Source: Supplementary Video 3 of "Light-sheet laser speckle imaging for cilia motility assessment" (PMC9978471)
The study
The authors build an inverted light-sheet laser speckle microscope to measure cilia motion without labels. They use human nasal epithelial cells from healthy donors, grown at an air-liquid interface until ciliated, then immersed in medium and imaged at about 22 °C.

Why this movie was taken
The microscope also has a bright-field (transmission) mode with a 520 nm LED and a 60x water objective, meant to complement the speckle data. This movie comes from that mode: transmission images of cells, apparently unstimulated, recorded at 300 frames per second for 2 s, cropped to a narrow box and processed pixel by pixel by temporal autocorrelation. There is no dye or marker. It is a single panel in false colour, apparently dark blue for low and red for high values; no colour bar is shown, and whether the values are in velocity units is not stated. No clock or scale bar is printed, and the time between movie frames is not stated. The identification rests on file order and the narrow crop.

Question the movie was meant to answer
How is ciliary motion distributed over the field, and how does it change with time?

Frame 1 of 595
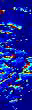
Human nasal epithelium is a mosaic of multiciliated cells, mucus-secreting goblet cells and basal cells. Each mature multiciliated cell typically carries a couple of hundred cilia, several micrometres long. In each cilium, ATP-driven dynein arms slide the microtubule doublets of the 9+2 axoneme past one another, and anchoring and regulation turn that sliding into a fast power stroke and a slower, bent recovery stroke. Neighbouring cilia, coupled through the fluid, can beat in metachronal waves that carry mucus out of the airway. At about 22 °C, dynein cycles more slowly than at body temperature, so such cilia commonly beat at several hertz.

With no label, moving cilia reveal themselves by changing the transmitted light; the autocorrelation map asks where that motion occurs and how it varies without stimulation.

In this first map, activity is already uneven: high values form short streaks and small clusters, concentrated in the central stretch of the strip, with broad low-value areas between and beyond them. The clusters probably mark beating tufts or rows of cilia. Quiet areas could be non-ciliated cells, resting or out-of-focus cilia, or cell-free medium. One map cannot establish beat frequency, stroke direction or coordination, and isolated high pixels may be noise or drifting debris.

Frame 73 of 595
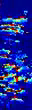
The cilia at the quieter end of the strip probably complete one full beat here. Early in the interval a strong stack of bands flares near that end, travels toward the far end within about ten maps and is gone. After a quiet spell, slanted streaks move back toward the quieter end over about 20 maps and fade, and the same stack flares again 57 maps after the first. The slender parallel streaks may be ciliary shafts in profile.

If the 595 maps nearly match the 600 or so camera frames, this interval lasts about 0.24 s and the beat about 0.19 s, or 5.3 Hz. The forward sweep takes roughly half as long as the return. In isolated tracheal cilia the faster stroke is the effective one and the slower is recovery (PMC6197291), so the forward sweep is probably the power stroke.

Farther along, a compact bundle sweeps the opposite way, toward the quieter end, soon after the first stack, so the field does not beat as one. A locally quiet area need not lack cilia, since this end falls silent between strokes.

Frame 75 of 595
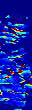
The cilia are probably sweeping sideways through part of a single stroke, with their shafts crossing fresh ground at each step. The stacked bands near the quieter end shift progressively toward the far end, roughly at right angles to their length, and tilt and break up as they go. Several clusters in the central and far stretches shift roughly the same way, which suggests neighbouring cilia moving together here. Others fade or fragment, so not every bundle can be followed.

If maps keep pace with the camera, two steps take about 7 ms, under 4 per cent of the 0.19 s beat. That fits dynein-driven bending carrying a shaft along its arc, and the direction and pace match the quick forward sweep that opened the previous beat, probably the power stroke. A passing metachronal wave or a brief whole-sample shift could look similar over so short a time.

A spot therefore brightens and fades largely because a cilium crosses it, not only because the beat speeds up and slows down.

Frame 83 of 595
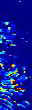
Bundles of cilia near the far end probably pass through a brief fast phase of their beat and then slow or leave focus. This region is fairly quiet at first, jumps to high values within a step, stays strong for about six maps and has faded to about half by the end. At camera pace the burst lasts roughly 20 ms of a 27 ms interval, short enough for part of a power stroke at about 5 Hz. Its bands move both ways at once, some toward the far end and some toward the quieter end, so two overlapping tufts may be stroking here.

The stacked bundles near the quieter end keep shifting toward the far end before breaking up, and the central bundles go with them. All these groups overlap in time, so I see no clear metachronal delay.

Late in the interval, activity withdraws toward one long side of the strip, and streaks at the far end become more oblique. If the cell surface lies on that side, bending shafts may be pulling their tips inward; tilting out of focus would look similar.

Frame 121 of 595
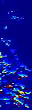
The cilia at the quieter end probably make their slower return stroke here, after most of the field has paused. Activity drains from the far end first, lingers weakly in the central stretch, then nearly vanishes across the strip before rebuilding within about 20 ms at camera pace. Slanted streaks then appear between the centre and the quieter end and move toward that end over about 15 maps, weakening as they flatten. The same slanted phase came about 56 maps earlier, matching the 0.19 s beat.

Oblique streaks at the far end also move toward the quieter end, so both groups swing the same way for now. The shared lull could mean that neighbours are loosely synchronised through the fluid, but separate rhythms can also pause together by chance, and a focus change could mimic it.

By the end, the quieter end has faded again while the far end remains vigorous and reaches the opposite long side. The two groups restarted together but do not stop together, and no travelling metachronal wave is evident.

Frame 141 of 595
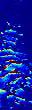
Cilia at the quieter end probably fire a power stroke and glide to its limit. That end is almost silent at first, then within about four steps (some 13 ms at camera pace) strong stacked bands span the strip's width. The bands travel quickly toward the far end for about eight maps, then creep on the same way, fading and drawing back toward the first long side. Slowing without reversing is the end of a stroke; the recovery swing has not yet begun.

The last stack here came 57 maps ago, again giving about 0.19 s, or 5.3 Hz, plausible at 22 °C.

Just after this stack appears, a far bundle flares in nearly straight bands and sweeps the other way, toward the quieter end, for about ten maps. By the end, central bands have begun moving toward the far end instead. Neighbouring tufts thus stroke in opposite directions almost together, which a whole-sample shift could not produce. They probably belong to different cells, beating with different orientation or phase, and a field-wide metachronal wave remains unproven.

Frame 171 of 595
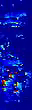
The cilia probably complete a sweep toward the far end, pause near its limit, then swing back. Activity drains from the central stretch and peaks at the far end as oblique bands, then collapses almost everywhere to faint specks and a small cluster. Within about 17 ms at camera pace, slanted streaks flare between the centre and the quieter end; they gather into a compact patch, then weaker bands closer to that end, opposite to the earlier drift. Meanwhile central activity breaks into clumps that drift toward the far end, so the two groups do not move as one.

This flare comes 30-40 maps after the last stack here, a little past the middle of the 0.19 s beat, as expected if each beat gives two bursts, one per stroke. The returning streaks reach about as far across the strip as the stack did, but take roughly 15 maps to cover ground the stack crossed in eight. Pace, rather than reach, marks this as the recovery stroke.

The far end now stops last, not first as in the previous lull, so the quieting has no fixed order and a regular metachronal wave remains unproven.

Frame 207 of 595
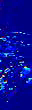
The cilia at the quieter end probably fire another power stroke, while far cilia sweep to meet them. Activity is low at first, with thin oblique streaks mostly toward the far end. Strong stacked bands then appear at the quieter end and run toward the centre, and the central-to-far bundles flare at the same time but move the opposite way, toward the quieter end. The quieter end empties within about 25 ms at camera pace, while the far bundles stay vigorous a little longer before breaking into patches.

This stack comes 54 maps after the last strong one, supporting a beat of about 0.18-0.19 s, near 5.3 Hz; the weaker slanted flare between them fits the return stroke. The far sweep also repeats, about 55 maps after the similar one in the previous beat.

As the burst passes, far bands change from mostly straight to elbowed, probably as bends travel along the axonemes, though two overlapping tufts could also look kinked.

The two groups now flare together, where one beat ago the far sweep peaked slightly later, so their offset is not fixed. Strokes that converge are hard to read as one metachronal wave.

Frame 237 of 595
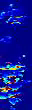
The cilia at the quieter end probably make a return stroke while the central and far cilia sweep the opposite way. The central and far bundles strengthen first, reach across the strip and travel toward the far end for about 15-20 maps. Slanted streaks then appear nearer the quieter end, move toward that end and flatten into weaker bands as the far bundles fade. Simultaneous travel in opposite directions cannot come from a whole-sample shift; the two groups are out of step.

The quieter end's return recurs 57-58 maps after its last one, but this sweep toward the far end follows the previous one there by about 70. The groups may therefore beat at different rates, roughly 5.3 and 4.3 Hz at camera pace, which would let their offset drift.

Motion then shrinks to a few small clusters, probably because both groups happen to be near turning points. In the last few maps a far bundle flares again as strong, nearly straight bands and starts toward the quieter end, just as the next stack begins weakly there. It is probably the tuft that swept that way in earlier beats. No continuous metachronal wave is evident.

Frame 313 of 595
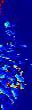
The cilia at the quieter end probably run through about one and a third beats here. A strong stack opens the interval, sweeps toward the centre within about eight maps and fades. Slanted streaks later move back, give way to weaker, flatter bands nearer that end and nearly vanish, and a second stack, about as strong as the first, flares 57 maps after it. That order matches a power stroke, its slower return and the next power stroke, still at about 5.3 Hz at camera pace.

The far cilia keep another timetable. As the first stack runs toward the centre, a far bundle sweeps to meet it, and oblique streaks at the far end then also move toward the quieter end. Before the second stack the far cilia peak as a dense patch whose bands move both ways; they fall nearly silent during that stack and partly recover as oblique streaks afterwards.

The far cilia thus flare with one stack and rest through the next, although the quieter end's stroke hardly changes. Tufts beating at different rates would drift apart like this, without any change in coupling, though focus shifts could contribute. No metachronal wave is evident.

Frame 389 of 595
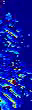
The cilia at the quieter end probably complete a full beat: return swing, power stroke and the start of the next return. From near silence, slanted streaks appear, flatten nearer that end and weaken; a strong stack then spans the strip's width, sweeps toward the centre within about eight maps and dies away. After a faint lull the slanted streaks are back about 54 maps after the last ones, and the stack follows its predecessor by 57 maps, so the beat holds near 5.3 Hz at camera pace.

The central and far cilia first sweep strongly toward the quieter end as flat bands. They then reverse, just as the stack fires, and run toward the far end with it, so for one stroke the whole strip moves the same way. Such a shared sweep looks like synchrony, but the far-going sweeps here still come about 70 maps apart, not 57, so this is more probably two rhythms coinciding.

The far end is sparse in the first slanted phase but packed with strong oblique streaks in the second, as differing rates would predict. Changing focus could add to this, and no continuous metachronal wave is evident.

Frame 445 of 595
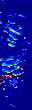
The cilia at the quieter end probably complete one full beat here, return swing then power stroke. Slanted streaks give way to weak, flatter bands nearer that end, then a strong stack spans the strip's width and is gone within about 30 ms at camera pace. A faint lull follows and slanted streaks return about 54 maps after the last ones, still giving 5-6 Hz. During the first return swing the far cilia also sweep strongly toward the quieter end.

After the stack, activity appears progressively farther along: first in the central stretch, with the far end nearly empty, then densely through the far end, over some 60 ms, moving toward that end. This could look like a metachronal delay, each group stroking after its neighbour. However, one beat ago the central sweep began together with the stack, and now it lags by about ten maps. That slip is what a roughly 70-map rhythm beside a 56-map rhythm would give, so differing rates explain it better than a fixed delay.

The far end finishes nearly empty, though it was packed with oblique streaks in the previous slanted phase. The quieter end's cycle recurs, but the far cilia do not keep step with it.

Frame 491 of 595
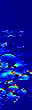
The cilia at the quieter end probably finish a return swing, pause, and fire the next power stroke. Slanted streaks become flatter bands nearer that end, nearly vanish, then a strong stack spans most of the strip and collapses within about 25 ms at camera pace. This stack comes 56 maps after the last, still giving about 5.3 Hz.

During that return swing the far cilia travel the same way, toward the quieter end. A bundle of flat bands makes a quick sweep, about 54 maps after its last, and long, hooked streaks at the very end of the strip follow more slowly, still moving that way as the stack fires in the opposite direction. Far shafts bending near the limit of their arc could make the hooks.

Just after the stack, motion weakens almost everywhere. Faint bands linger at the quieter end, reaching only part of the way from the first side, while the centre strengthens and begins to sweep toward the far end. This far-going sweep now trails the stack by about 20 maps, more than one beat ago, so the delay keeps growing. That argues against a regular metachronal delay and for two rates side by side; drifting focus could contribute.

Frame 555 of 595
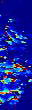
The cilia at the quieter end probably complete another full beat: return swing, brief turn, power stroke, then the start of the next return. Slanted streaks shrink to faint, flatter traces nearer that end while almost the whole strip quiets. A strong stack then spans most of the width, 55 maps after the last, and within about 11 maps (some 35 ms at camera pace) gives way to scattered patches farther along, as if the shafts have swept toward the centre. That end falls nearly silent before slanted streaks return, keeping the beat near 5.3 Hz with no obvious slowing.

The far cilia do not match this cycle. At the first slanted phase they finish a sweep toward the far end, about 70 maps after the last one, and a second bundle sweeps back through it. While the stack fires, oblique far streaks move the opposite way, toward the quieter end. At the second slanted phase strong, flatter bands appear that stop short of the far end.

I still see no clean metachronal delay. Steady local rhythms of different frequency, perhaps in tufts that overlap in the view, fit better than one rhythm with variable coupling, though focus changes could alter the far pattern.

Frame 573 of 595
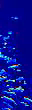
The cilia at the quieter end probably finish the return swing they had just begun and slow to a stop at its limit. Their slanted streaks move toward that end and flatten over about nine maps (30 ms at camera pace), then dim with little further travel until only specks remain. Such slowing fits shafts nearing a turning point, where dynein activity would switch sides of the axoneme before the next sweep, though loss of focus could also dim them.

The far cilia first make a brief, strong sweep toward the quieter end as mostly flat bands, with the very end of the strip sparse. Within a few maps the travel reverses: activity spreads to the far end, where streaks become long and oblique, and then thins and withdraws from the opposite long side through the centre. The two groups thus move apart for most of this interval.

The far-going sweep comes about 69 maps after the last one. In the previous return swing it peaked a few maps before the quieter end's streaks; now it peaks a few maps after them. The offset is therefore still slipping rather than repeatable, as differing rates would give, and no continuous metachronal wave is evident.

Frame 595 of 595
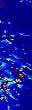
The cilia at the quieter end probably fire one last power stroke while the far cilia finish theirs. From near silence, that end fills with stacked bands within about four maps (13 ms at camera pace). The bands shift toward the centre, tilt and weaken, and are nearly gone by 15 maps (50 ms), as if the shafts were reaching the end of their arc. This stack comes 59 maps after the last, within the beat-to-beat scatter of a few maps.

The far cilia, still showing oblique streaks that drift toward the far end as the stack appears, fall almost silent as it tilts. Activity then resumes through the centre and extends into the far end as shorter, mixed-angle patches. It jumps ahead faster than the bands were travelling, so it is probably more than the same shafts sweeping through. Central patches drift toward the far end while some far ones drift the other way.

The order, stack then centre then far end, recalls the spread about three beats earlier, but then the far bundles swept one way and here they do not. This does not make a metachronal delay. The quieter end's repeated strokes fit unstimulated beating near 5.3 Hz beside far tufts on other rhythms.

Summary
Nasal multiciliated cells drive their cilia with dynein motors that slide axonemal doublets; anchoring turns sliding into bending. Here the cilia probably beat steadily, their shafts appearing as streaks wherever they change the transmitted light. Times assume maps follow the camera at 300 per second, so 595 maps span about 2 s.

Cilia at the quieter end give the clearest rhythm. A strong stack sweeps toward the centre eleven times, from about 0.05 to 1.93 s, every 56 ± 2 maps (0.19 s, 5.3 Hz), with no missed beat and no slowing. Each sweep takes about 30 ms; after a quiet spell, weaker slanted streaks move back over about 70 ms. In isolated tracheal cilia the faster stroke is the effective one (PMC6197291), so these are probably power and recovery strokes.

Central and far cilia are not irregular but mixed. One bundle sweeps quickly toward the quieter end every 53 maps (5.7 Hz). Another, overlapping it in the view, sweeps toward the far end every 70 maps (4.3 Hz) and swings back in between. Their timing relative to the quieter end therefore slips from beat to beat. Whole-strip lulls, deepest near 0.33 and 0.52 s, probably come when several groups pause together.

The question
The movie answers this largely. Ciliary motion is patchy: strongest and most frequent from the centre toward the far end, intermittent at the quieter end, and weaker along the long side opposite the probable cell surface. Frames 1, 237 and 595 show the central-to-far activity; frame 121 shows the quieter end nearly silent; frame 445 shows it active while the far end is almost empty. Over time, motion rises and falls rhythmically with no lasting trend. The movie does not settle absolute speed, absolute beat frequency or stroke identity, because scale, map interval and units are missing; the frequency ratios do not depend on the map interval. No field-wide metachronal wave is evident.

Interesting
First, neighbouring tufts keep at least three separate rates, so apparent alternation near 1.0 s, a shared sweep near 1.18 s and an ordered spread near 1.4 s are passing coincidences, not changes of coupling. In the zebrafish nose, cilia likewise beat in frequency patches that limit synchrony to short range, and raising viscosity enlarges the synchronised domains (PMC9940908). Confidence is high for the different rates, moderate for their lying in different cells. Cell-border labelling with phase maps from raw video, at several viscosities, would test it.

Second, the 5.7 Hz far bundle makes its quick sweep in the direction opposite to the quieter end's. The two cells may be oppositely oriented, as could happen if planar polarity is poorly aligned in culture, but viewing angle or overlap could mislead. Confidence is low to moderate. Basal-foot staining, or beads followed above each tuft, would test it.

Third, the quieter end's forward stack is about two to three times stronger than its return, yet reaches about as far across the strip. Speed, not reach, separates the strokes here, as power-recovery asymmetry would. Confidence is moderate. Tracing single shafts in side view while following beads in the medium would show which stroke drives flow.

